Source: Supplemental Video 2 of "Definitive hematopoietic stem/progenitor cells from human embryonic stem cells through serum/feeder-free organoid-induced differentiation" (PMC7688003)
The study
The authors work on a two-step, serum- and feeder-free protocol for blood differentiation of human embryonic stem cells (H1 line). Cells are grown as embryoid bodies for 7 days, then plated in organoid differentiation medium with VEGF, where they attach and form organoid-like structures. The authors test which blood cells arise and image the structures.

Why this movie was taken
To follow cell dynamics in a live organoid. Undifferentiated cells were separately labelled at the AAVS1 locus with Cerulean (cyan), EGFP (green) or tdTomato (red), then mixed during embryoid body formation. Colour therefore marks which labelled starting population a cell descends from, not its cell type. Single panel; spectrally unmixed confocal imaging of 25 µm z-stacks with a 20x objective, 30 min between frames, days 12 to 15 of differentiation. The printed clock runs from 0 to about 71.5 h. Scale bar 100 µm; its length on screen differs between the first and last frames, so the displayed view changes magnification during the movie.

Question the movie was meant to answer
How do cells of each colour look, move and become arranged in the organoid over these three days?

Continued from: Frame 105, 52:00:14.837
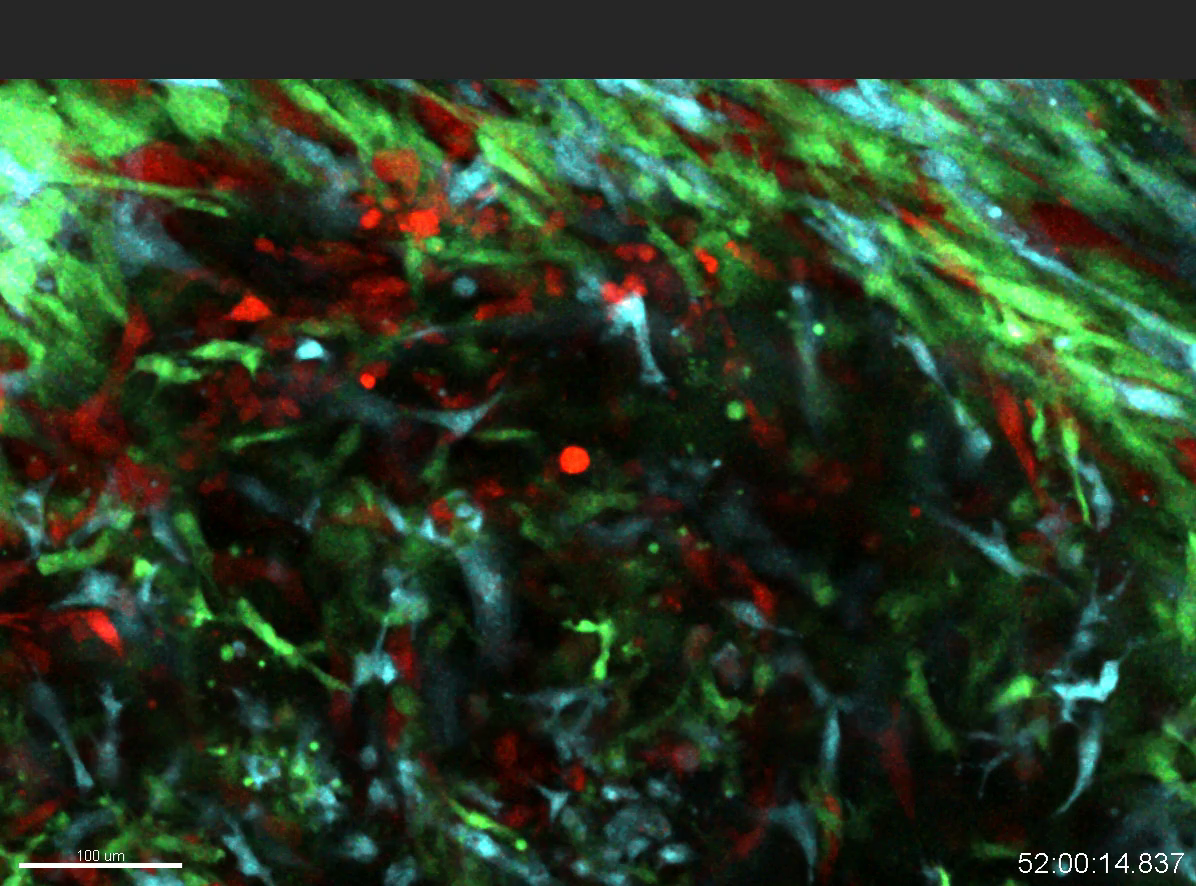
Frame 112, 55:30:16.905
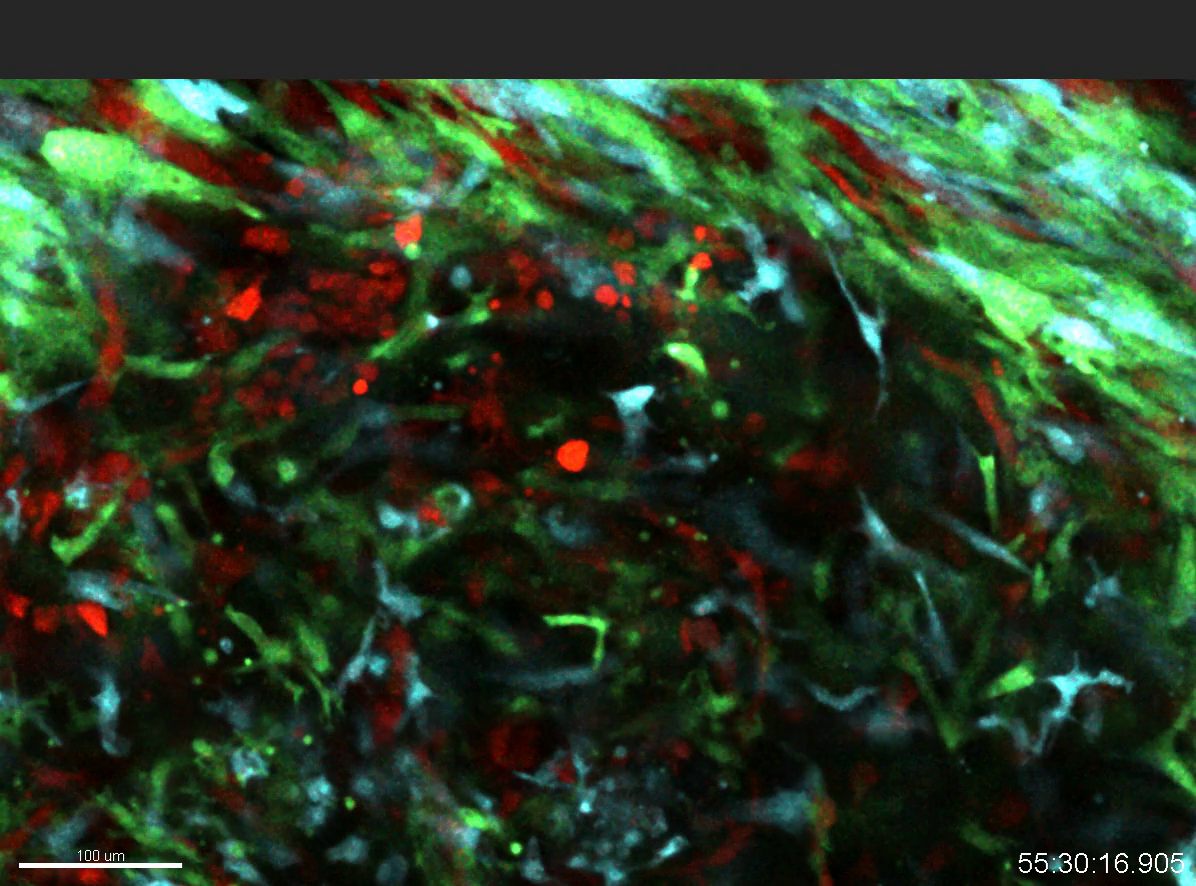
Cells along the collar's inner edge are turning from branched into stretched forms, as mesenchymal-like cells do when one axis of protrusion wins; the collar holds its layout, while scattered, elongated cells now occupy what was the dense core. A Cerulean spindle lying along the edge at 52 h seems to part, its upper end becoming a small branched cell by 52.5–53 h; two overlapping cells separating would look the same. By 54.5 h that cell is a spindle with thin processes at both ends, spanning about 100 µm at 55.5 h. A nearby EGFP tripod also becomes a long rod between 54.5 and 55.5 h, so this behaviour is not limited to one label.

Above the core, the Cerulean cell releases the tdTomato pieces by 54 h, compacts and ends roughly 50 µm away, while tdTomato bodies remain near the old contact. That weakens my uptake suggestion and favours transient contact or overlap.

Within the collar, a bright EGFP cell broadens from 54 h, whereas a wide tdTomato cell fades from view and others become narrow parallel spindles; spreading and movement through depth could both contribute. The large tdTomato cell stays whole but turns slightly angular, possibly beginning to attach.

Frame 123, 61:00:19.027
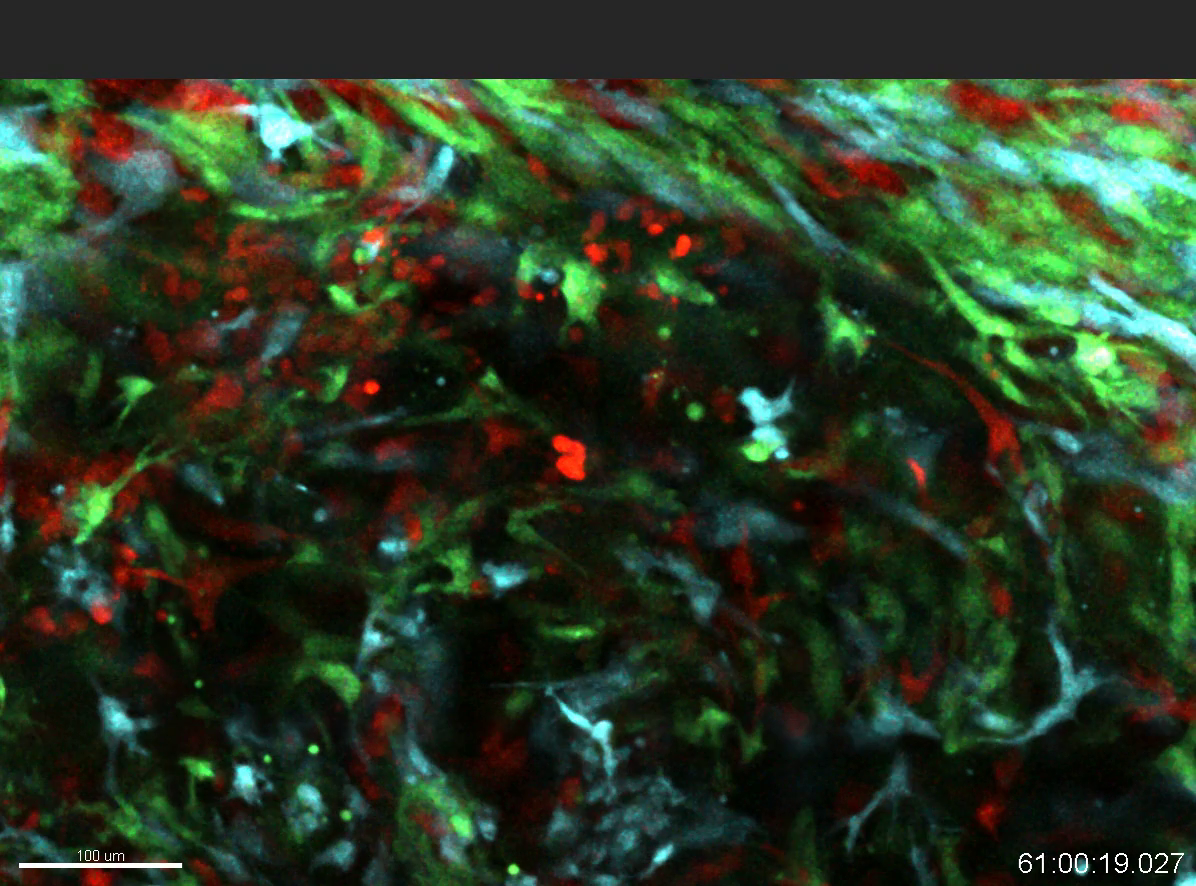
A Cerulean cell at the collar's inner edge has probably died, and an EGFP neighbour has moved into its place. The spindle that was lengthening at 55.5 h collapses into a compact, spiky body by 56 h, stays put until 58 h, then turns dim and granular by 59 h. An EGFP process reaches toward it from the collar, and by 60 h an EGFP cell sits there among small pale particles. Clearance of debris by this neighbour is possible, but uptake is not shown; the Cerulean cell could also have left the slice.

Nearby, a broad Cerulean cell leaves the collar's edge, crawls roughly 75 µm into the looser zone and by 60 h touches an EGFP body, becoming lobed by 61 h. A tdTomato collar cell draws out a long, thin tail, as polarised cells do.

The large tdTomato cell, compact until about 59 h and enlarged to roughly 20–24 µm, pushes out a thick bud at 60 h and by 61 h is folded into an S. That growing arm is unlike scattered apoptotic blebs; division, attachment or a blood-type cell extending a protrusion remain possible.

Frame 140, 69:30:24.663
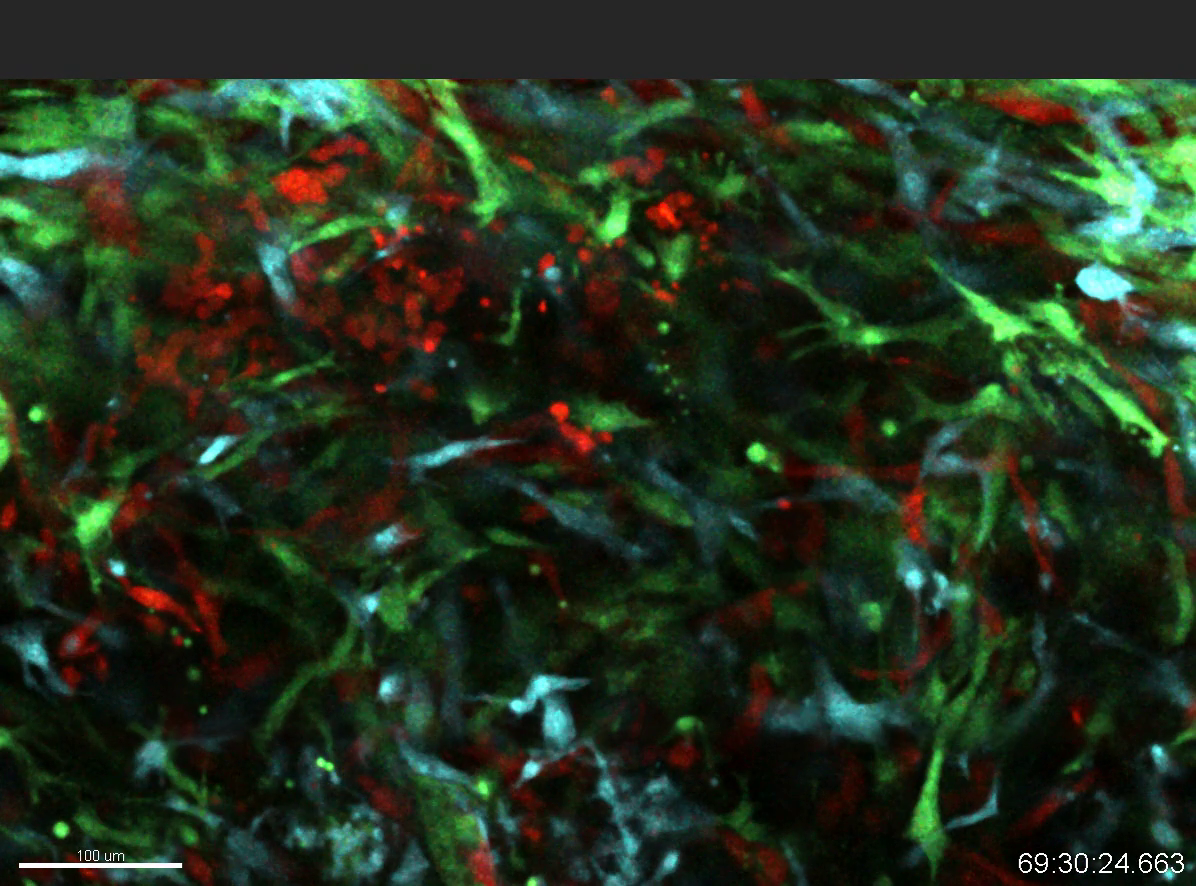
Cells in the imaged collar are losing their tight parallel packing, so the collar itself is now remodelling. From about 65 h its broad EGFP-rich sheet resolves into narrower cells with dark gaps, and by 68 h dim Cerulean cells cross them as a branched mesh. Stromal cells pulling apart and re-spreading along new axes could do this, though a drift in depth could expose a looser layer. At its inner edge an EGFP cell reaches into the looser zone from 64 h and, by 69.5 h, carries several long processes, as a probing mesenchymal-like cell does. A bright Cerulean spindle beside it at 68 h is replaced by a compact body, perhaps rounding to divide or detach.

The large tdTomato cell unfolds by 62 h into a curved rod about 45 µm long and 9 µm wide and holds it until 66.5 h. It then narrows at a neck into a knob and a wedge, and one body of about 8 µm separates by 67.5 h and stays beside it. Apoptosis could shed such a body, but the parent cell persists. Megakaryocytes extend thick protrusions in mouse marrow (PMC6211653), so that is a guess worth testing. The Cerulean cell touching the EGFP body disappears by 64 h, through death or exit from the slice.

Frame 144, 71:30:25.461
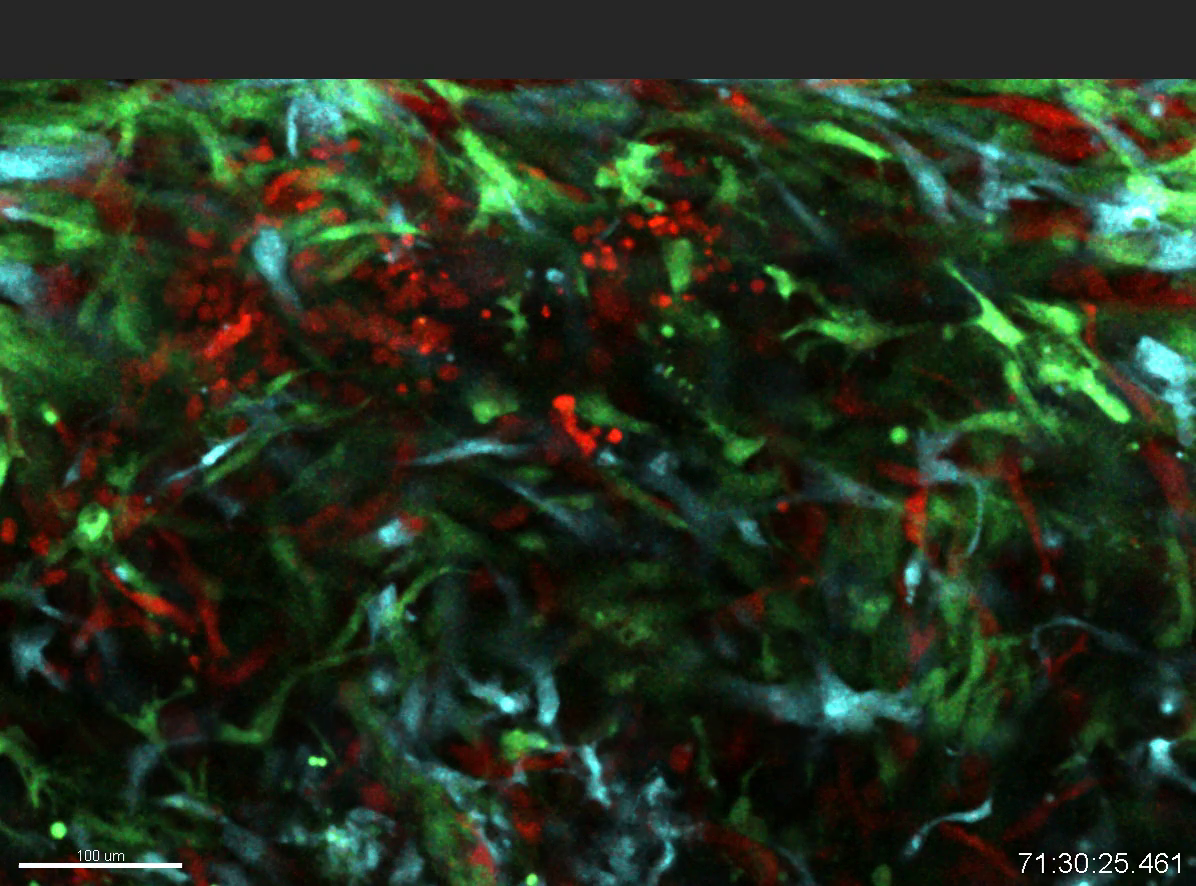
Cells at the collar's inner edge are still trading one protrusion for another as filming ends. The compact Cerulean cell there draws out a tail by 70 h, joins or overlaps a neighbour along it, then becomes a broad body displaced away from its earlier position by 71.5 h. This favours crawling over the division I suggested. The multi-process EGFP cell beside it pulls in its blunt outer arm from 70.5 h, leaving small fragments near the old tip, as retracting cells can when adhesions tear. Its link to a branched EGFP neighbour also thins, so this contact is probably brief too.

In the looser zone, an irregular tdTomato clump resolves into separate round bodies, roughly 7–9 µm across, beside a larger field of round tdTomato cells. They could be loosening blood-like cells or apoptotic bodies; without a blood or death marker, neither is established. The dumbbell-shaped tdTomato cell persists with its small satellite body.

Elongated cells of all three labels remain intermingled, but small round cells in this part of the looser zone are mostly tdTomato-derived, a local bias rather than wholesale sorting.

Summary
From day 12, an attached organoid has a dense core, a looser zone and a collar of aligned cells, and individual cells change shape within hours. All three labelled populations contribute to each compartment. Spindle-shaped and branched cells, probably mesenchymal stroma, extend a process, shift their body and retract. Cerulean cells leave an EGFP-rich group at 8–14 h, one of them then fragmenting, and most single-cell contacts last from half an hour to a few hours. Some mixed structures last longer: a blind-ended tube at the core's rim, walled by EGFP and Cerulean cells around small tdTomato cells, is present until its tip leaves view after 19 h, and an oval nest holds from 25 to 35 h. EGFP cells round up and give two bodies at 34.5–35 h and 39–40 h, probably divisions; others bead, probably dying (by 19 h, 43.5 h and 45.5 h).

The main change is that the core disperses. Its area free of labelled cells rises from about 17% in the first 12 h to a third at 25 h, 58% at 41.5 h and 75% from about 55 h, while the collar stays bright; scattered elongated cells take its place. Meanwhile the looser zone near the collar fills until about 40 h, with tdTomato-derived cells doubling in area between 24 and 40 h. By 65–69 h the imaged collar also loses its tight packing. A shallow stack cannot exclude some sinking of the core, and pan and magnification changes cut off part of the organoid from 15–20 h on.

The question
Partly answered. All three labels include elongated, branched, motile cells and remain intermingled in collar, looser zone and the dispersing core, so no population owns a compartment. Cerulean and EGFP cells are mostly spindles or branched forms. tdTomato cells take these shapes too, but supply most of the small round cells in the looser zone, already accumulating by 31–40 h and in large clusters at 71.5 h. Movement is mainly individual protrusion and retraction rather than collective flow. The movie cannot assign cell types or clones, and 30 min intervals with depth drift leave many identities uncertain.

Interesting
1. Round cells in the looser zone are mostly tdTomato-derived. A few tdTomato founders may have expanded locally into blood-like cells. In another day-15 organoid of the study (Supplemental Video 4), round-cell clusters are largely EGFP with some tdTomato, which argues against a property of the tdTomato line itself. Swap labels, barcode clones, and stain for CD43, CD45 and cleaved caspase-3.

2. The core disperses while the looser zone fills. A companion time-lapse of what appears to be the same organoid (Supplemental Video 3) shows the same change in a wider view, so it is not just the moving frame. Cells may migrate outward, flatten or die. Confidence is moderate. Image deeper stacks with fiducial beads, track nuclei, and stain for PDGFRβ and CD31.

3. The mixed-origin tube and nest enclose small tdTomato cells. They could be vessels carrying blood cells, ducts or folds. Stain for CD31, VE-cadherin and an epithelial marker, and test for a lumen with injected dye.

4. One tdTomato cell stays compact, 17–24 µm across, from about 22 to 59 h, then unfolds into a 45 µm rod (62–66.5 h) and sheds one small body by 67.5 h. It recovers from lobing at 42.5 h, which argues against early death. It could be a megakaryocyte, a macrophage or a cell delayed in division. Use 5 min imaging with a nuclear reporter, a death dye and CD41 and CD14 staining.

